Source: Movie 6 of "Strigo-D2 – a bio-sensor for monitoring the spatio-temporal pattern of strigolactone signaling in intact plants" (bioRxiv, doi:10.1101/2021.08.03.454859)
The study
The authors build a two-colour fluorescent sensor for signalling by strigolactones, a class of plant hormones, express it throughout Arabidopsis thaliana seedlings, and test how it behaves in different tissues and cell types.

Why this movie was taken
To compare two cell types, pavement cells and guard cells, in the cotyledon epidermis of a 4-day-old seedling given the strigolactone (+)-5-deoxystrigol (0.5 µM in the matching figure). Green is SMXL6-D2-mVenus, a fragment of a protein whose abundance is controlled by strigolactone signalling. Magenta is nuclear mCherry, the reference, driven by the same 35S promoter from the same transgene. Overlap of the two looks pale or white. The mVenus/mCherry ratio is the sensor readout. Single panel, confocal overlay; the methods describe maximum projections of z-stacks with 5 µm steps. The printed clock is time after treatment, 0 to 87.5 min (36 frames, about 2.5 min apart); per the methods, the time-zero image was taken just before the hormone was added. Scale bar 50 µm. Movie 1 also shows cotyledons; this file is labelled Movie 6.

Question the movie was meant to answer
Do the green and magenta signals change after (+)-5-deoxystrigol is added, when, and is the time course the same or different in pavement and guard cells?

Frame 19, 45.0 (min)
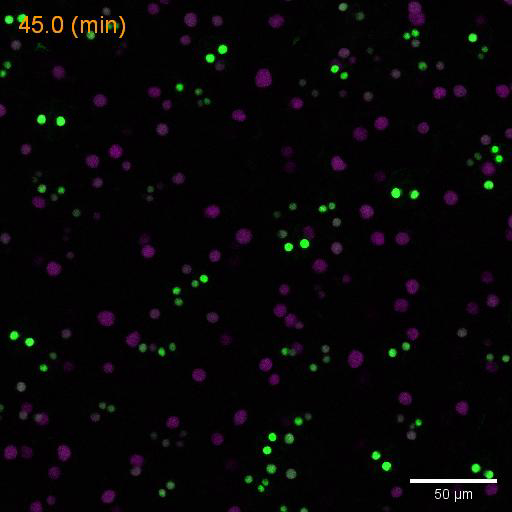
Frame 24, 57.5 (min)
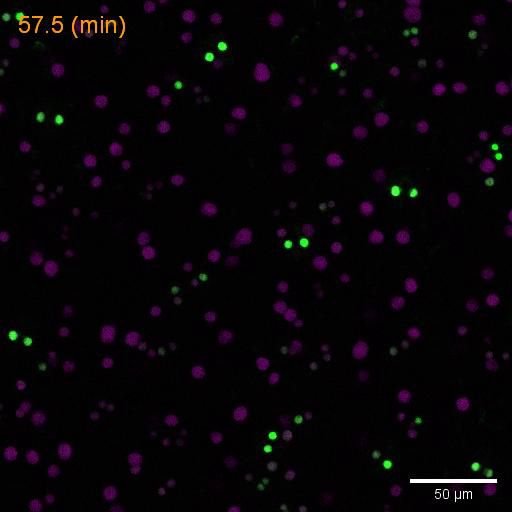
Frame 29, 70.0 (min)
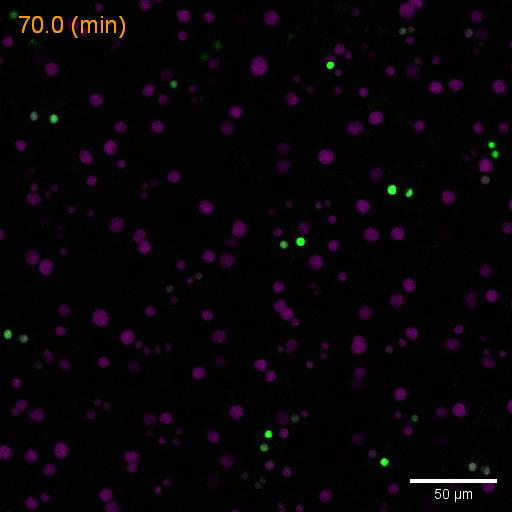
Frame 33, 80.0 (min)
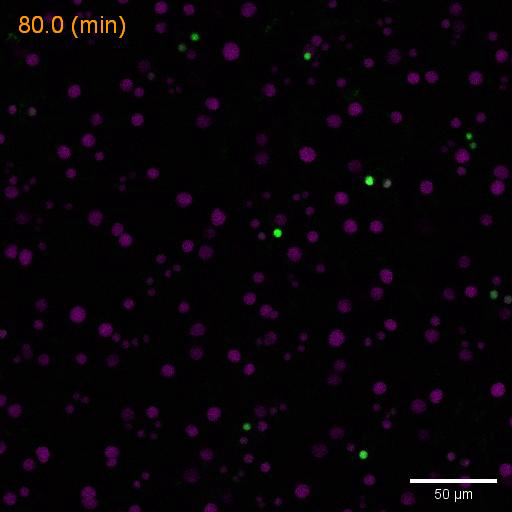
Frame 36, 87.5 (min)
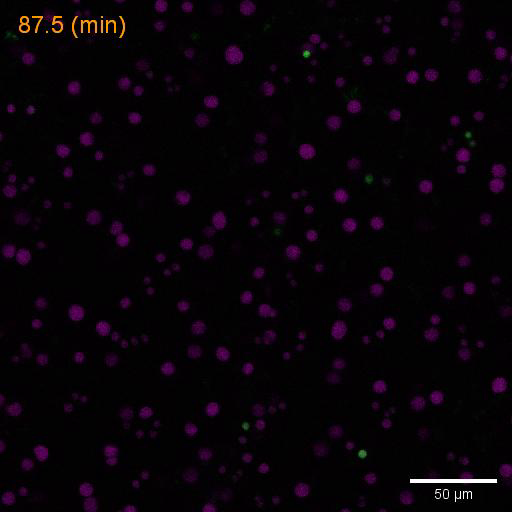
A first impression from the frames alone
Sister guard cells lose D2 one at a time, and the leading sister lies on no consistent side. Frames: in most pairs that can be followed, one nucleus pales at held mCherry while its sister stays mVenus-rich. In the scale-bar pair the leader tips by about 65 min and the other is still mVenus-rich at 87.5 min. The leader is the left cell in the central and upper-left pairs but the right cell in the right-of-centre and left-edge pairs, which argues against a simple hormone or imaging gradient across the field. Established: sisters come from one symmetric division and carry the same transgene. Inference: each guard cell may set its own lag through D14/MAX2 dose, D2 pool or hormone uptake, with little exchange between sisters. Sisters at different depths, and clipped starting values, remain partial alternatives.

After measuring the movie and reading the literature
A few sister guard cells respond far apart
After strigolactone is added to a cotyledon, most sister guard cells lose the sensor protein within about ten minutes of each other, but in a minority of stomata, up to about half an hour separates them and neither side consistently leads.

The decisive tests, unclipped raw data, fine z-steps, a mock or d14 control and a tracer for exchange between sisters, cannot be run here, and the one repeat available is weak: in Movie 1 only 1 of 12 sister pairs diverges two-fold. The finding is therefore kept narrow.

Strigolactone triggers loss of the SMXL6-D2 fragment, so green leaves a nucleus while mCherry stays. Beside the scale bar one guard cell falls through half-scale green at 53 min and its sister at 84 min, with mCherry visible in both. The central and right-of-centre pairs differ in ratio at 70-75 min, but their last part is loss of focus. The upper-left lag is 3-14 min depending on threshold, and the left-edge pair cannot be timed.

Most pairs are not like this. Of 26 curated pairs 20 are ratio-timed: median lag 4 min, 12 under 5 min and 8 at 10 min or more. Of seven timed large stomata, three reach 10 min and one reaches 30. Sisters are closer than random partners, yet size-matched nearest non-sisters differ by a median 8.3 min against 6.6 for sisters, so nuclear size or age may explain most of the likeness. The leader lies left in 11 of 20, with no preferred direction.

A hidden difference in starting sensor remains the main rival because green is clipped. A 31-min offset needs a 4- to 25-fold excess depending on the half-time assumed. Lag follows mCherry when scored by ratio (rho -0.65), but not by plain green (rho -0.26, p 0.22). The one divergent Movie 1 pair began with unclipped, near-equal ratio and later stood at 55 against 158 green with mCherry 52 and 63, which speaks against this rival for that pair alone. Focus, wrong pairing of crowded nuclei and unblinded curation weaken other cases.

What is seen is a ratio difference between sisters in a minority of stomata. An intrinsic delay from scarce D14/MAX2 or uneven hormone entry is untested; the absent MAX2 reporter in guard cells is only compatible. Absence of exchange between sisters is not addressed.

The paper plots class means (Fig 6D) and shows the discordant pair in Fig 6C without comment; its panel labelled 80 appears to match the movie near 60 min. The nearest opened paper is the published version, PMC8774841, which reports slow guard cells as a class. Only the per-sister lag is left as new, a case of ordinary cell-to-cell variability.

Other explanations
1. Hidden difference in starting mVenus under clipping (about 0.35, the main rival). For: saturation; with G/R the lag follows lower mCherry (rho -0.65, p 0.002), partly built into the ratio. Against: with plain G no relation (rho -0.26, p 0.22). A 31 min offset needs 25-fold excess at a 6.7 min half-time, but 11-fold at 8.9, 7-fold at 11.2 (the laggard's own fit) and 4-fold at 15 min, so this is not excluded. In Movie 1 the discordant pair had near-equal early ratio, and early sister ratio did not predict late ratio (rho -0.20, p 0.54, n=12), a weak test because only one pair diverged.
2. Focus and 5 µm z-steps (about 0.1 for the scale-bar pair; it does spoil the endpoints of the central, right-of-centre, left-edge and top pairs).
3. Wrong pairing (about 0.2 for crowded pairs such as 103/69, 25/33, 34/46, which supply several of the 8 large lags; low for isolated stomata).
4. Field gradient (below 0.05): leader direction random; timing versus x p 0.13, y p 0.66.
5. Bleaching: unlikely as mCherry persists and sisters share a scan; no mock guard-cell control.

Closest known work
Nearest opened: PMC8774841 (published version, passages): same sensor and field type; guard cells slower than pavement cells and 'substantial differences between neighboring cells', meaning cell types. What is left as new is only the per-sister lag in a minority of stomata. PMC9917297 (opened, passages): plasmodesmata between sister guard cells; no hormone kinetics. PMC9120628 (opened, passages): calcium and actin scored per guard cell under ABA; no sister lag in passages read. PMC4338584 (opened, passages): Jas9-VENUS degradation sensor; no guard-cell data in passages read. PMC13150291 (opened): no hits on pairs or synchrony. PMC4507714, PMC6928132, PMC7047155: search listing only. Variable response between like cells is a familiar kind of result (general knowledge).

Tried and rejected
'Most pairs lose D2 one at a time': rejected. Strong stoma-level control of timing, my first draft's claim: withdrawn, since size-matched non-sisters are nearly as alike (8.3 against 6.6 min). A second discordant Movie 1 pair: withdrawn. Shared side or field gradient: not supported. '25-fold excess needed': narrowed to 4- to 25-fold. Sister lag from mCherry level: not seen with plain G, seen with G/R. Pairs 5/12 and 249/302 show little lag. The automatic pair list had false pairs (23/4, 50/14) and was replaced by unblinded curation. Starting ratio from early Movie 6 frames: not measurable. Tests that could not be run: fine z, unclipped raw data, mock or d14, tracer exchange.

